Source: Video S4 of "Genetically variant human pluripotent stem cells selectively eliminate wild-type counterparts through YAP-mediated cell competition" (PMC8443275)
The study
The authors grow human pluripotent stem cells of normal karyotype together with genetically variant sublines that arose in culture, and ask whether and how the two populations affect each other.

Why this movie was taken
It follows individual cells in a mixed monolayer, from day 2 of co-culture, with a live apoptosis reporter present. Wild-type H7 cells carry H2B-RFP, a nuclear label, shown here in grey/white. The variant H7 subline (gains of chromosomes 1, 12, 17q and a 20q copy number variant) expresses GFP, shown in green. Red is a live caspase-3/7 dye, which reports caspase activation. It is a 4D rendering of Airyscan confocal stacks: 10 µm deep, from below the middle of the nucleus to beyond the apical surface. The methods state one stack every 10 min for 15 h; whether the movie covers all of this is not stated. A title card comes first; the axes are in µm and the field is about 83 µm wide.

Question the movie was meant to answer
How do the two cell types behave side by side in one monolayer, and in which cells, when and where does caspase signal appear, if at all?

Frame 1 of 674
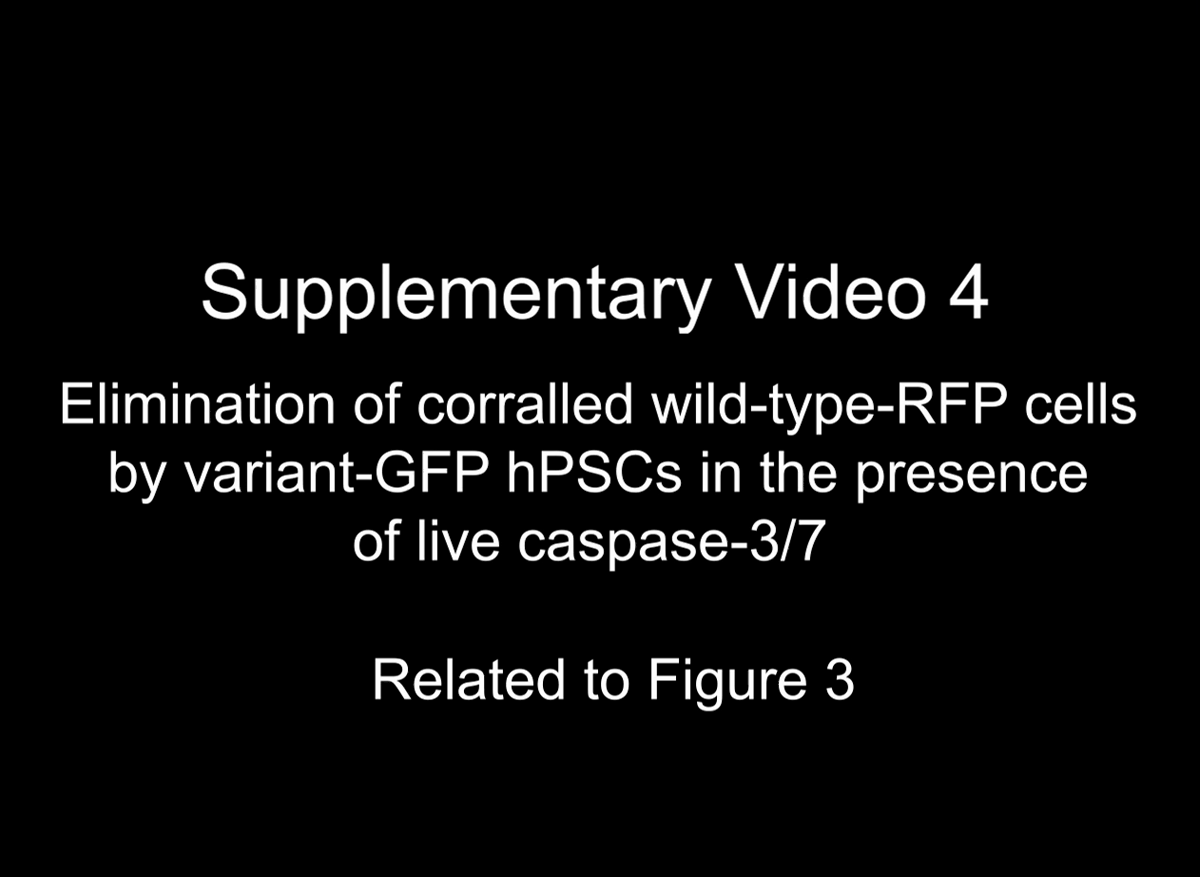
Human pluripotent stem cells grow as a tightly packed epithelial monolayer, joined by E-cadherin junctions and ringed by apical actomyosin, so each cell's shape and survival depend partly on its neighbours. These cells are known from other work to be primed for apoptosis: modest stress can release mitochondrial cytochrome c and activate caspases-3 and -7, which dismantle the cell. Variants that arise in culture often carry gains that blunt this response; the 20q region, for example, includes BCL2L1, which encodes anti-apoptotic BCL-XL, though whether that matters here is open.

The experiment places wild-type cells, whose chromatin carries H2B-RFP, among GFP-expressing variants two days into co-culture. H2B will show whether wild-type nuclei stay intact, divide, deform or condense; GFP will show how variant bodies occupy the space around them; the dye will report which cells activate caspase. The depth of the stacks should help tell whether a dying cell leaves apically, and whether squeezing precedes caspase activation or follows it.

No cells are visible yet, so their state is unknown. The title card says that variants corral and eliminate wild-type cells, which is the authors' conclusion, still to be tested against the frames.

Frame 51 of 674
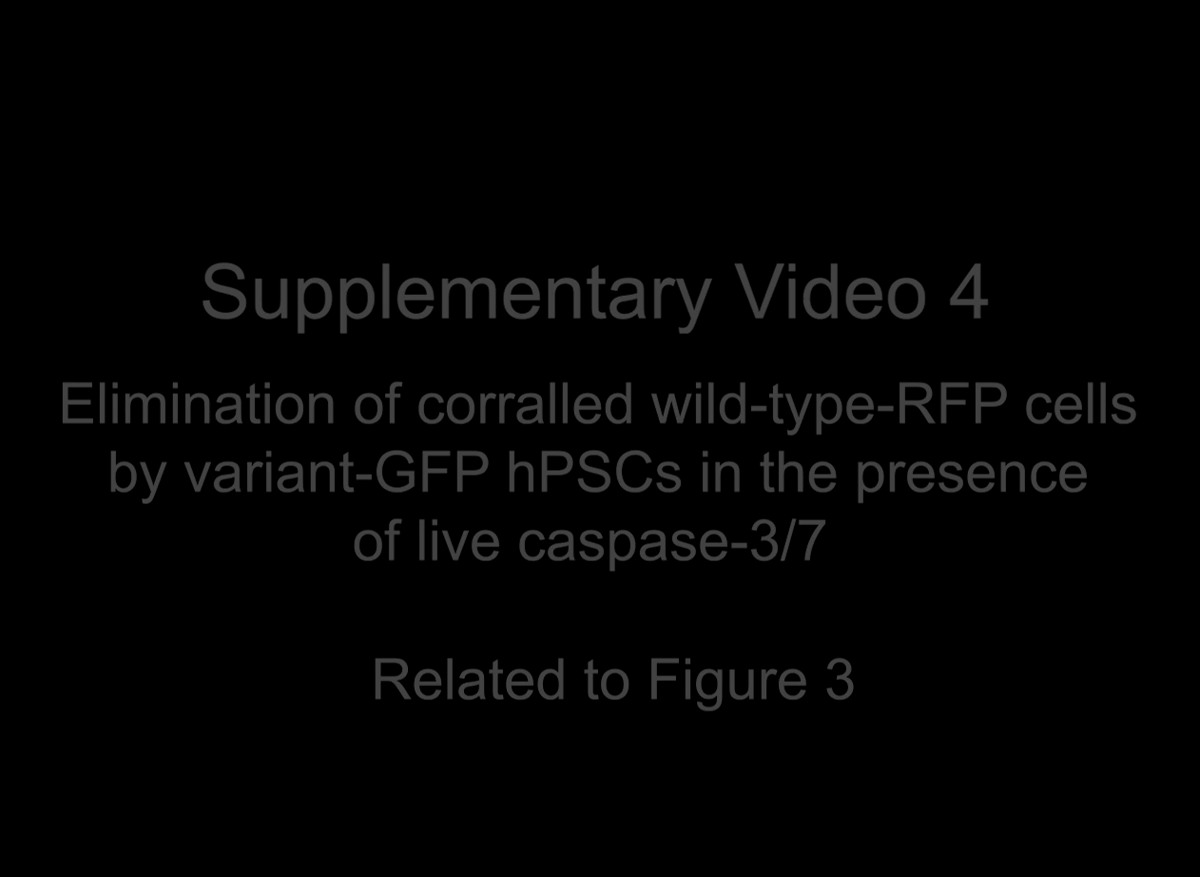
The co-culture is still out of view: only the title card fades, so neither the wild-type nor the variant cells have shown any behaviour, and no biological time can be assigned to this stretch. The claim of corralling and elimination stays untested.

When the cells appear, the first stack will matter as a baseline. By day 2 the two populations have already shared a monolayer long enough to touch, so wild-type cells may be partly enclosed by variants from the outset, in which case the movie would show the outcome of confinement rather than how it began. The useful starting facts will be whether H2B-RFP nuclei are round and evenly textured or already narrowed, how many of their borders face GFP-expressing neighbours, and whether any cell already carries caspase-3/7 signal.

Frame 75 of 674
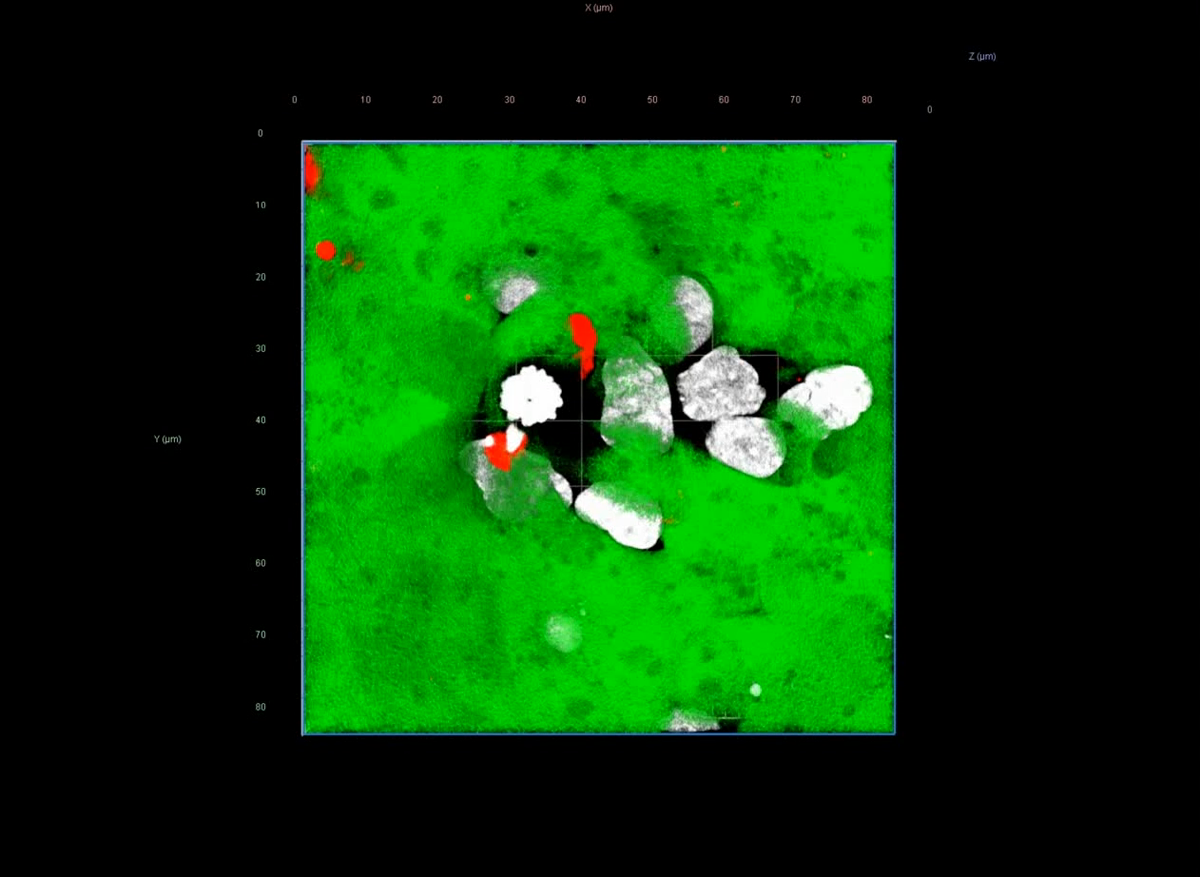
The wild-type cells already form a small island enclosed by a nearly continuous sheet of GFP-expressing variants, so the movie opens after confinement and cannot show how it began. The dark area around the H2B-RFP nuclei is probably unlabelled wild-type cytoplasm rather than empty space. Several nuclei are elongated or indented, which fits crowding, and GFP overlies parts of some, suggesting that variant bodies overlap them in depth, though a rendered stack cannot prove it.

Confinement has not stopped the cell cycle: one wild-type cell has its chromatin in a compact, scalloped rosette with a central hole and no caspase signal, most likely prometaphase or metaphase chromosomes seen along the spindle axis. Right beside it, caspase-3/7 signal surrounds small, dense H2B pieces, as expected of a wild-type cell already in apoptosis. Other caspase-positive bodies, at the island's edge and within variant territory, lack visible H2B, so their origin is uncertain. Most wild-type nuclei remain caspase-negative, so being enclosed does not kill at once.

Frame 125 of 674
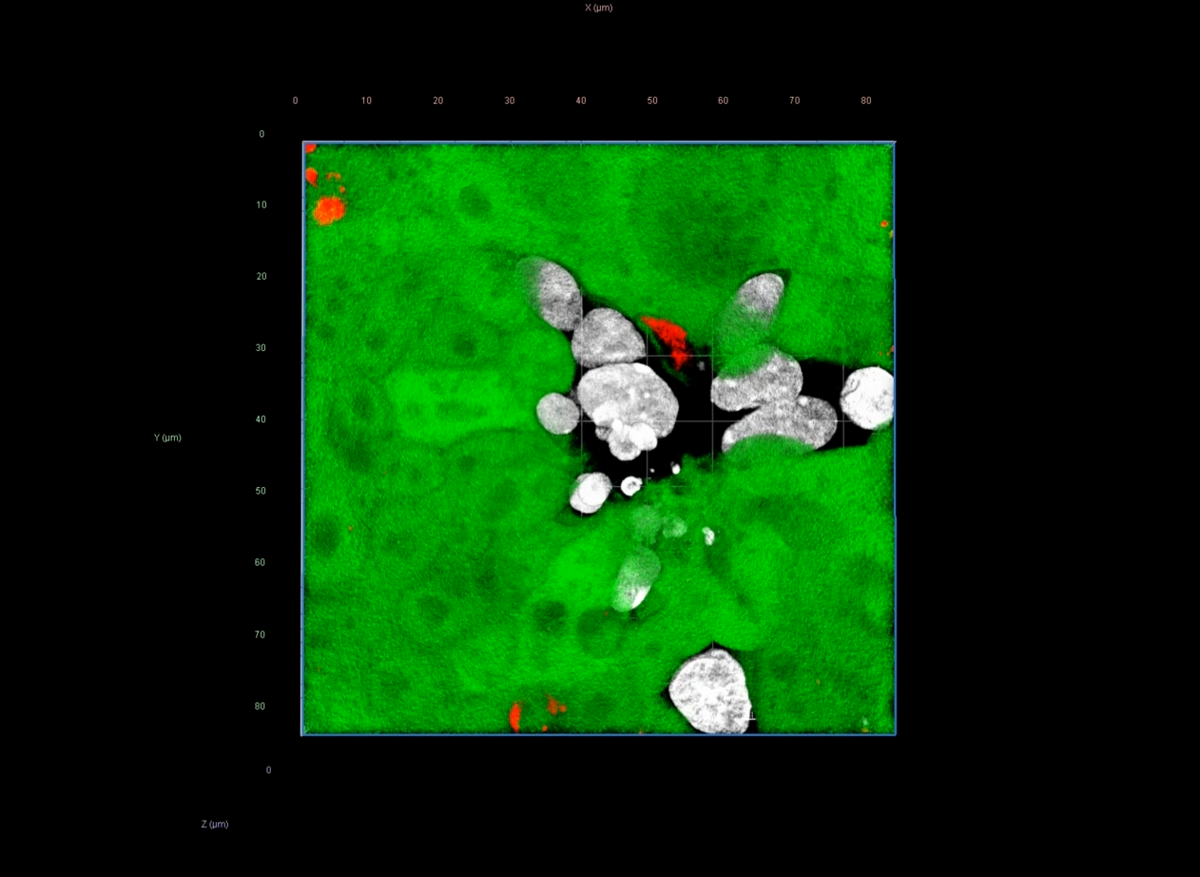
Confined wild-type cells both divide and die in this interval, which spans 14 image steps, about 2.3 h at the stated 10-min spacing, but the variants gain no net ground: the GFP-free area rises from about 11% of the field to 16%, then falls back to about 14% as wild-type nuclei break up. The mitotic cell divided promptly: one step after the rosette two H2B masses lie side by side, and they smooth into separate nuclei. The caspase-positive debris beside it is gone by the next step, through clearance or by leaving the stack. Dense, caspase-negative H2B beads at another border nucleus persist for about an hour, then vanish.

Where the island meets the variants, a bright, compact wild-type nucleus became angular, then jagged, and broke into scattered dense beads within about 20 min, most likely by apoptosis. A neighbouring nucleus collapsed in the same 10-min step. GFP overlies some pieces, so variants may cover or engulf them. No caspase-3/7 signal marks these fragments; the dye may lag, saturated H2B may hide a weak signal, or these deaths may not depend on those caspases. Deformation preceded the first break-up, but that does not prove that squeezing caused it.

The surviving nuclei pack more tightly, some flattened along the variant border. The caspase-positive body without H2B persists beside them, probably a retained remnant.

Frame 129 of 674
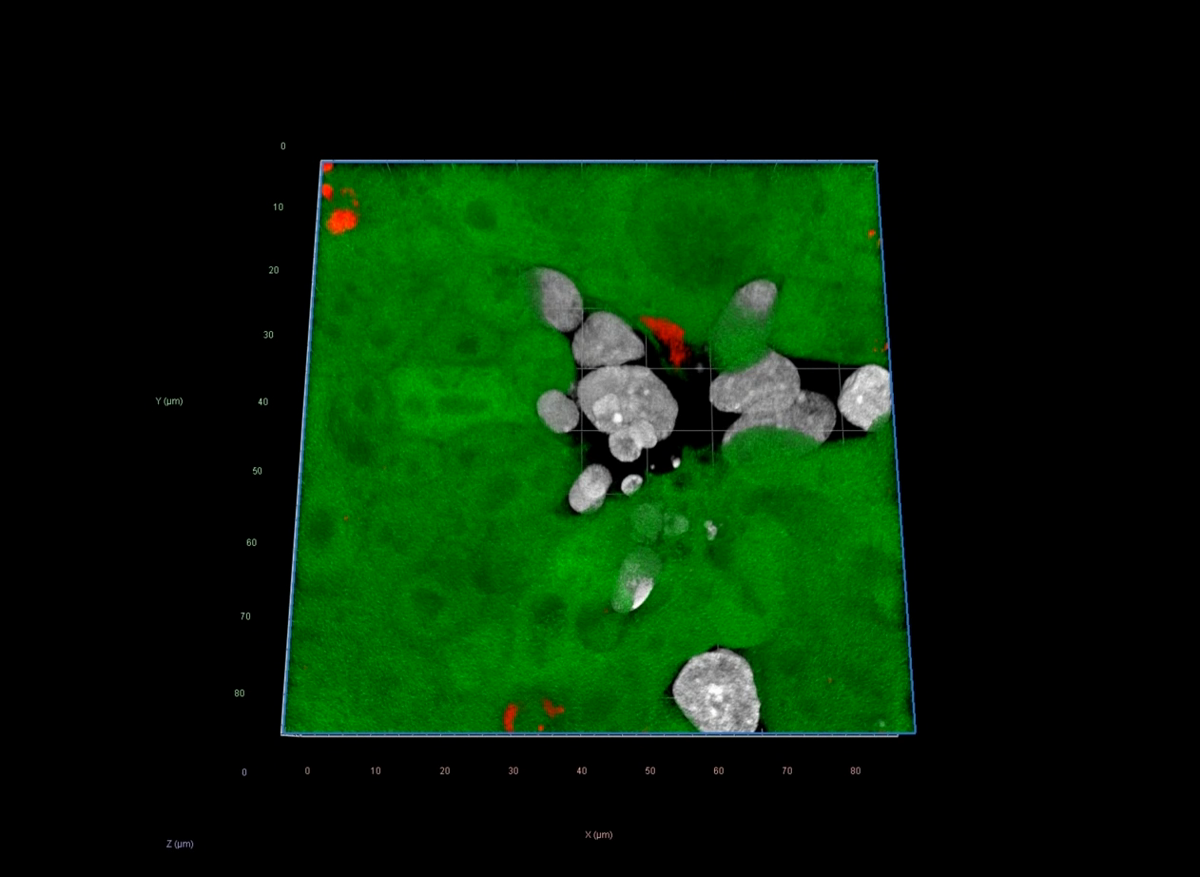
The cells hold the same arrangement, so this stretch probably shows one time point from a new angle as the volume tilts. The drop in H2B and GFP brightness comes with the changing view and does not report chromatin decondensation or loss of expression.

The tilt helps with depth. The dense H2B beads overlap the large, smooth-edged wild-type nucleus but keep their own rounded outlines, so they are more likely the remains of a dead neighbour lying above or below it than pieces breaking off it. The living nucleus is therefore crowded by debris as well as by cells. Across the island, two wild-type nuclei overlap each other, and GFP still covers the edge of one, which strengthens the idea that variant bodies extend over or under the wild-type cells.

The beads still carry no caspase-3/7 signal, while the H2B-free remnant keeps its own. With no biological time evident, this neither tests for a dye delay nor shows whether the beads are being extruded or engulfed.

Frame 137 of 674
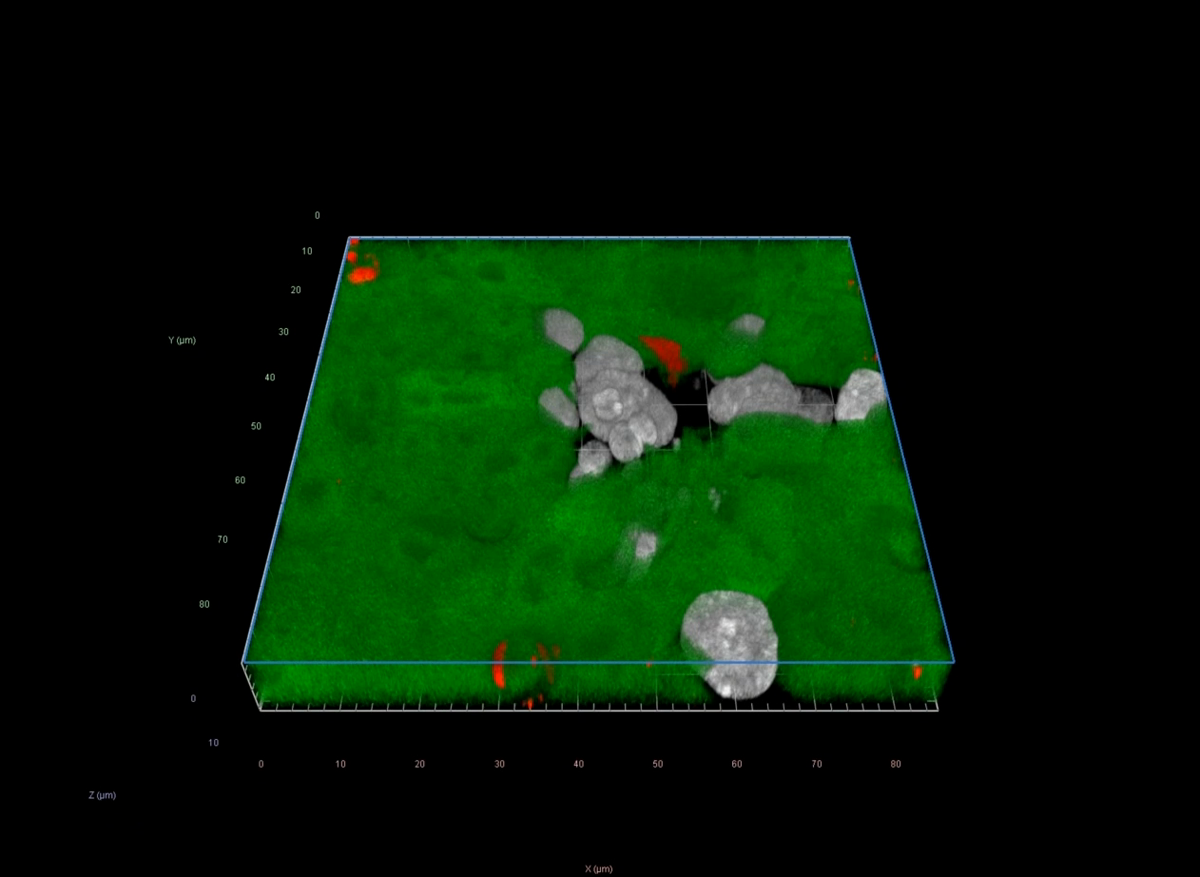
The cells are probably still at a single time point while the view tilts further: nuclei, debris and caspase-3/7 bodies keep the same neighbours, so no new death, division or advance of the variants can be read here.

The oblique view does show how the two populations share depth. Variant bodies rise beside the wild-type island and hide the near sides of several nuclei; one at the far border now shows only its tip through GFP. This supports variants leaning over wild-type cells as well as surrounding them, though rendering opacity could exaggerate the cover.

The debris lies at more than one level. The larger dense H2B beads stay in front of the big intact nucleus, so they probably sit on its viewer-facing side, while smaller beads at the island's edge drop out of sight behind variants. If that side is apical, the larger beads could be leaving apically and the smaller ones being retained or engulfed, but a static view cannot show either.

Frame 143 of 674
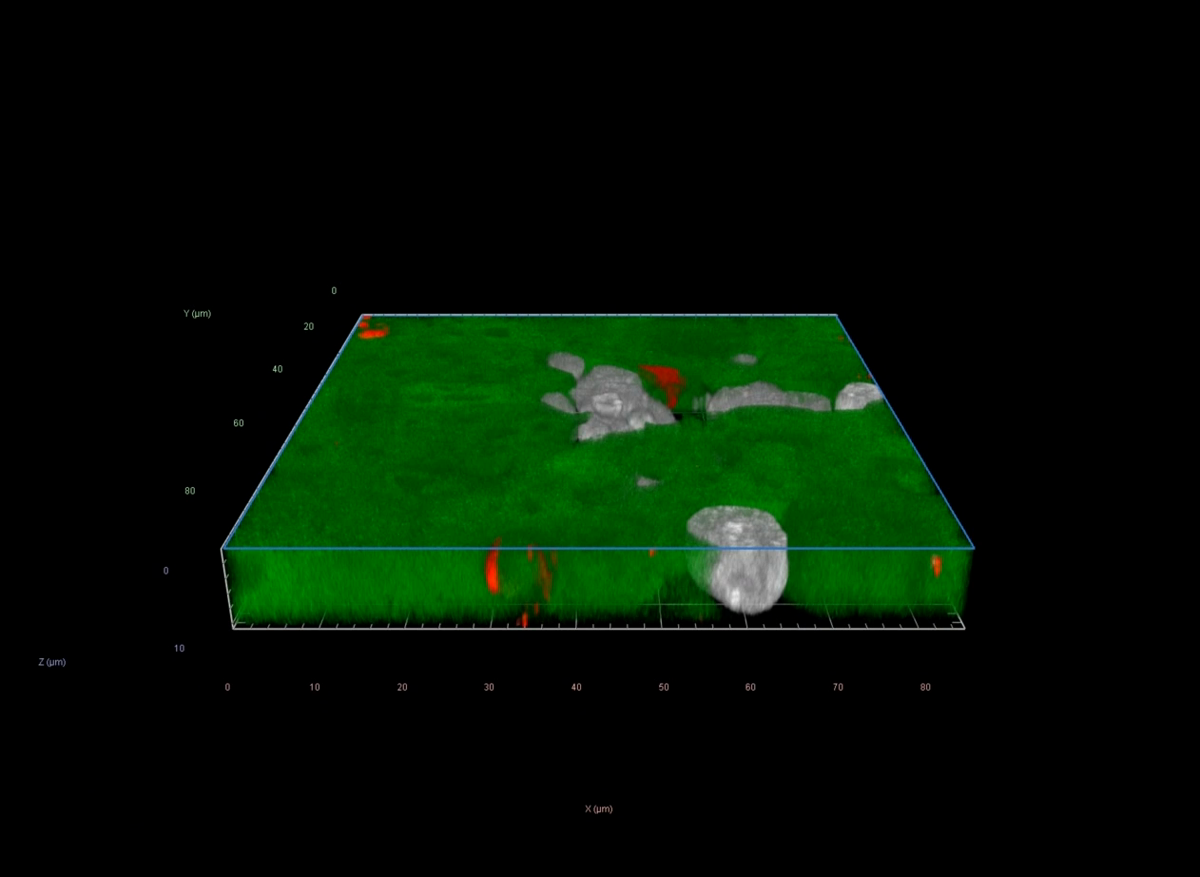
The cells show no new division, death or variant advance; they are probably still at one time point seen at a lower angle, which now exposes the sheet in profile. Variants fill almost its whole imaged depth beside the island, so wild-type cells are walled in along their sides as well as surrounded in outline.

The profile also suggests which way the cells face. The wild-type nucleus at the cut edge is flat on the side facing us and rounded on the far side, where variant GFP fades raggedly. Since the stack starts below mid-nucleus and ends beyond the apical surface, we are probably looking from the basal cut, though signal loss with depth could mimic this. My earlier suggestion that viewer-facing beads might be leaving apically is therefore weakened; they may be retained within the layer.

The caspase-positive remnant beside the island is broad near the cut and narrows deeper in the gap, as if wedged between cells. Caspase-positive crescents in variant territory likewise span several micrometres of depth, so they are not just surface debris.

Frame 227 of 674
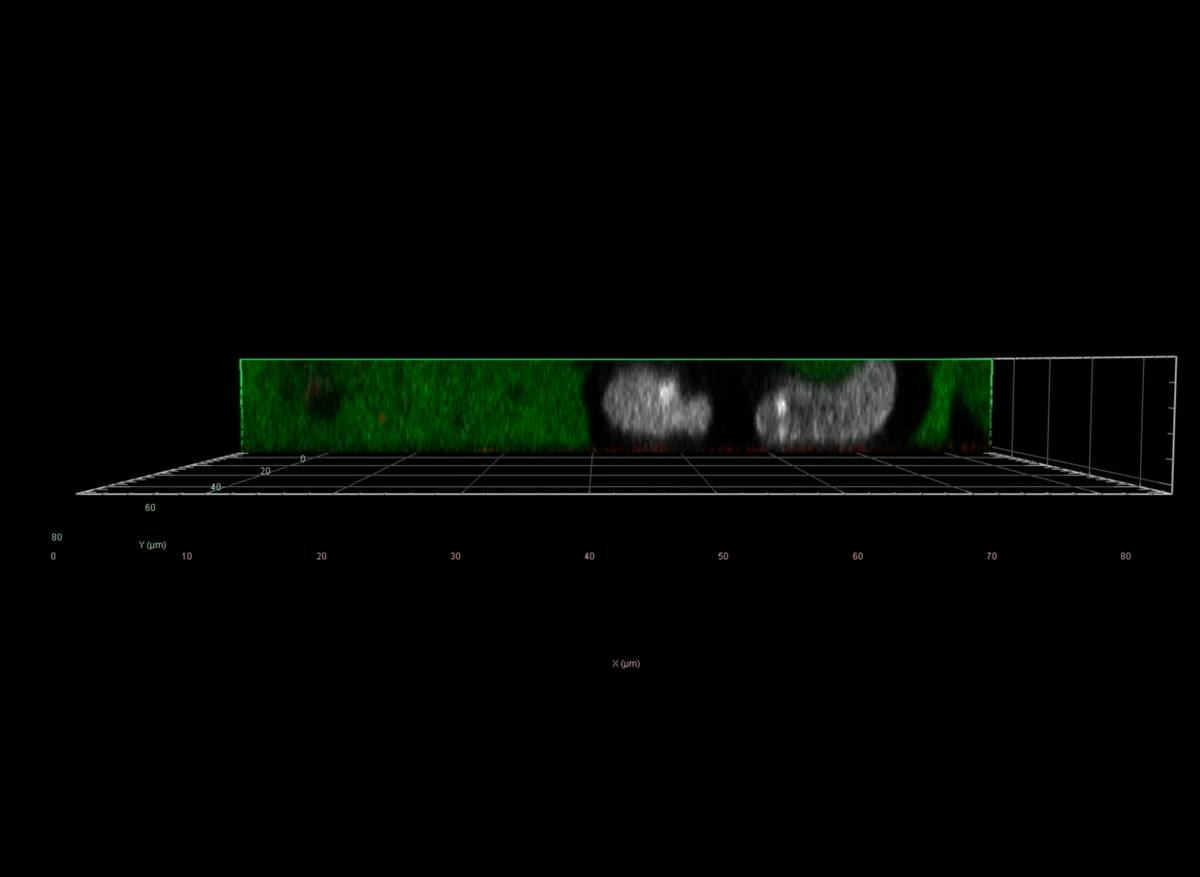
The cells are probably still at one time point; a cut now passing through the volume shows how they share depth, so the successive outlines are not divisions or deaths. Variant GFP fills the layer beside the island, while several wild-type nuclei keep a dark margin, probably their own cytoplasm. Farthest into the cut, GFP dips into the face of one wild-type nucleus, or a pair of touching nuclei, making a saddle. This section supports true overlap rather than a rendering effect, and suggests a variant presses from what is probably the basal side, though a static shape cannot prove force.

Nearer the front, a small body with a bright H2B rim and hollow core sits almost directly in GFP, with little dark cytoplasm. Chromatin pushed to the rim fits a dying or engulfed nucleus, but a small living one is possible. The dense beads beyond it lie at several depths inside the sheet, supporting retention over apical release. None of these H2B bodies shows clear caspase-3/7 signal; the faint speckle along the sheet's lower face looks like background.

